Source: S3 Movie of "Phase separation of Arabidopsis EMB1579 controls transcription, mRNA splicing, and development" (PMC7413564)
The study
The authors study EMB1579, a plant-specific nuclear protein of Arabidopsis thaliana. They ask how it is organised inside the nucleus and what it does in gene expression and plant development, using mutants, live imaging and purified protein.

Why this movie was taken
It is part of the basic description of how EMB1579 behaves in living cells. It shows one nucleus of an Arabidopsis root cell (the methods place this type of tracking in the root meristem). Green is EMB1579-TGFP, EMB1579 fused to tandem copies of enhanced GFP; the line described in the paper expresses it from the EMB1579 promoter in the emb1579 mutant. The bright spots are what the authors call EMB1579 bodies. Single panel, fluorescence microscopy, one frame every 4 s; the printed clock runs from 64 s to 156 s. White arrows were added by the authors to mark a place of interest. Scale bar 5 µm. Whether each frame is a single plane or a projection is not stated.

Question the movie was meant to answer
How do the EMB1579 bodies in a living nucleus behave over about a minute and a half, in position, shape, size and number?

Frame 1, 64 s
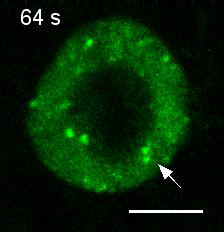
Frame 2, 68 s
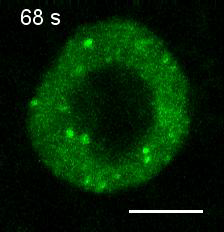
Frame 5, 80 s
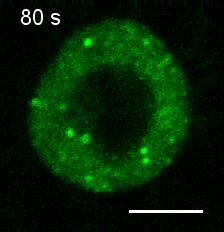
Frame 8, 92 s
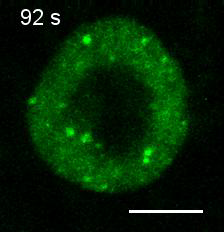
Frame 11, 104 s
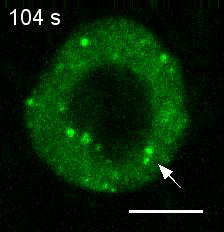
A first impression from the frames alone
Several close approaches without fusion, then rapid coalescence: delay before contact far longer than the merger. Seen: the two bodies stay about 0.5-0.7 µm apart for over 40 s. They close and reopen (close at 72 s, clear gap at 80 and 88 s, close at 92-100 s, wider at 104 s), and their axis tilts from one side to the other. They then become one elongated mass at 112 s and one compact body by 116-120 s. Established: liquid droplets in open contact coalesce at a speed set by viscosity and surface tension. Inference: the slow step is making contact, not relaxing afterwards. Chromatin or RNA between the bodies, or a surface layer, could hold them apart, and fusion would follow when that barrier opens. The tilting at near-constant spacing suggests a shared pocket or a thin tether.

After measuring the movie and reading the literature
Two nuclear droplets wait, then merge quickly
In one plant nucleus, one pair of protein droplets stayed about 0.6 micrometres apart for at least 44 seconds, with changes in spacing of only about 0.1 micrometre, and then merged within 8 to 12 seconds; why they waited is untested.

This rests on one fusion of one pair in one nucleus. No depth, chromatin or RNA signal is available, so the cause of the wait cannot be tested here.

Seen: two EMB1579 bodies at the nucleolar edge remain two in 12 of 12 frames from 64 to 108 s, 0.616 µm apart on average with no net approach. They form an elongated mass at 112 s and a round body by 116-120 s. Total signal after is 0.86 of that before, with saturation in both, so it fits fusion only loosely. The axis tilts once near 92 s, through a sideways shift mainly of the upper body.

The closing and reopening needs a careful statement. It is in the images: frames the reader called open have a fitted distance 0.088 µm larger than those called close, half-pixel fits agree, and the spread of 0.041 µm exceeds planted constant pairs at 0.017-0.024. I therefore withdraw my first claim that it is only measurement scatter. But it is small. The spread is below that of 14 of 14 other pairs, imperfect controls since they include real motion and one weakly fitted near pair; a ±0.1 µm swing would have given 0.09. It has no memory between frames, and what the eye reads as closeness follows spot width more than distance. Scan jitter, shape change and true motion were not separated. No earlier frame shows contact: half-maximum edges stay 0.08-0.27 µm apart to 108 s, with no extra signal between.

Inferred: confined neighbours meet once and then fuse as small liquid droplets. I give this about 0.5. A barrier, a tether or a difference in depth remain possible. The bodies may be larger than the 0.31 µm average, which would bring them near contact, and the low radial spread is also what a link would give. Whether the slow step is contact cannot be told. The merger time is only an upper bound at 4 s sampling.

Repeats: none of 4 other movies shows a second case. Two more distant pairs in S2 do not fuse in 40 s. One purified droplet in S4 waits beside another without chromatin, though adhesion or depth may explain that.

Fig 2H shows the same merger from what matches 104 s on and omits the wait; Fig 5 adds no fusion. The nearest opened paper, on human nucleoli, reports slowed, coordinated pairs before fusion; hindered fusion is also known from checks. What is left is one plant example with distances over seconds. Many pairs imaged in fast volumes would decide.

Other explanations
A. Barrier at contact (chromatin, RNA or a surface layer) that opens at 108-112 s: about 0.15. For: lasting closeness, small reversible changes in distance, then abrupt merger. Against: contact before 112 s is not shown; n=1; S4 shows delay without chromatin, although adhesion or depth may cause that.
B. Shared pocket or tether: about 0.17. For: radial SD 0.041 against tangential 0.112 µm. Against: one sideways shift in 1 pair; another pair (L1-TL) shows 0.068 against 0.166; no visible link.
C. Depth: bodies apart in z until the last step: about 0.13. For: no z data; one in-focus plane could hide it. Against: the in-plane distance alone is already 0.6 µm.
D. One body dissolving or leaving focus: about 0.05. For: signal ratio 0.86, below 1. Against: centres converge 0.59, 0.44, 0.31 µm through an elongated form.
Separately, for the closing and reopening only: measurement or imaging effects (width change, scan jitter) as the main source, about 0.45; real movement of under 0.1 µm, about 0.55. Planted pairs and half-pixel fits favour something real in the images; width correlation r 0.82 favours focus or shape change for what the eye sees.

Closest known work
Nearest opened: PMC6879204 (passages): pairs of human nucleoli move independently unless about to fuse, when they slow and coordinate. Same: a measurable paired state before fusion. Differs: nucleoli, minutes to hours, many pairs.
PMC8613291 (passages): model in which chromatin gives an entropic barrier and slows nucleoli coalescence. Same: the barrier idea. Differs: simulation.
PMC7946874 (passages): DNA binding limits fusion of Hes.a/Gro condensates in Ciona; tested by mutants.
PMC8988007 (passages): telomeres rarely meet because tethered and subdiffusive, but can coalesce when brought together.
PMC11058242 (abstract only): Arabidopsis photobodies at preferred positions.
What is left as new: distances over time before one fusion of a plant nuclear body, on a scale of seconds. No search hit gave that for plants, but 10 or fewer title and abstract searches do not show absence.

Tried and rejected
My earlier statement that closing and reopening is no larger than measurement scatter: withdrawn, because the spread exceeds planted constant pairs and the reader's labels match fitted distances. Large swings of ±0.1 µm: rejected. Bridge between bodies: not seen. Gradual approach: no slope. Duplicate or spliced frames: frame differences even, 6.8-8.1 grey levels. Nuclear drift: up to 2.2 px in four reference bodies, less than the 5.8 px shift of the upper body. Second component in fits after 116 s: weak and wandering; not counted as a body, although two components still beat one there (dBIC 24-109), as expected if a single Gaussian is a poor model.

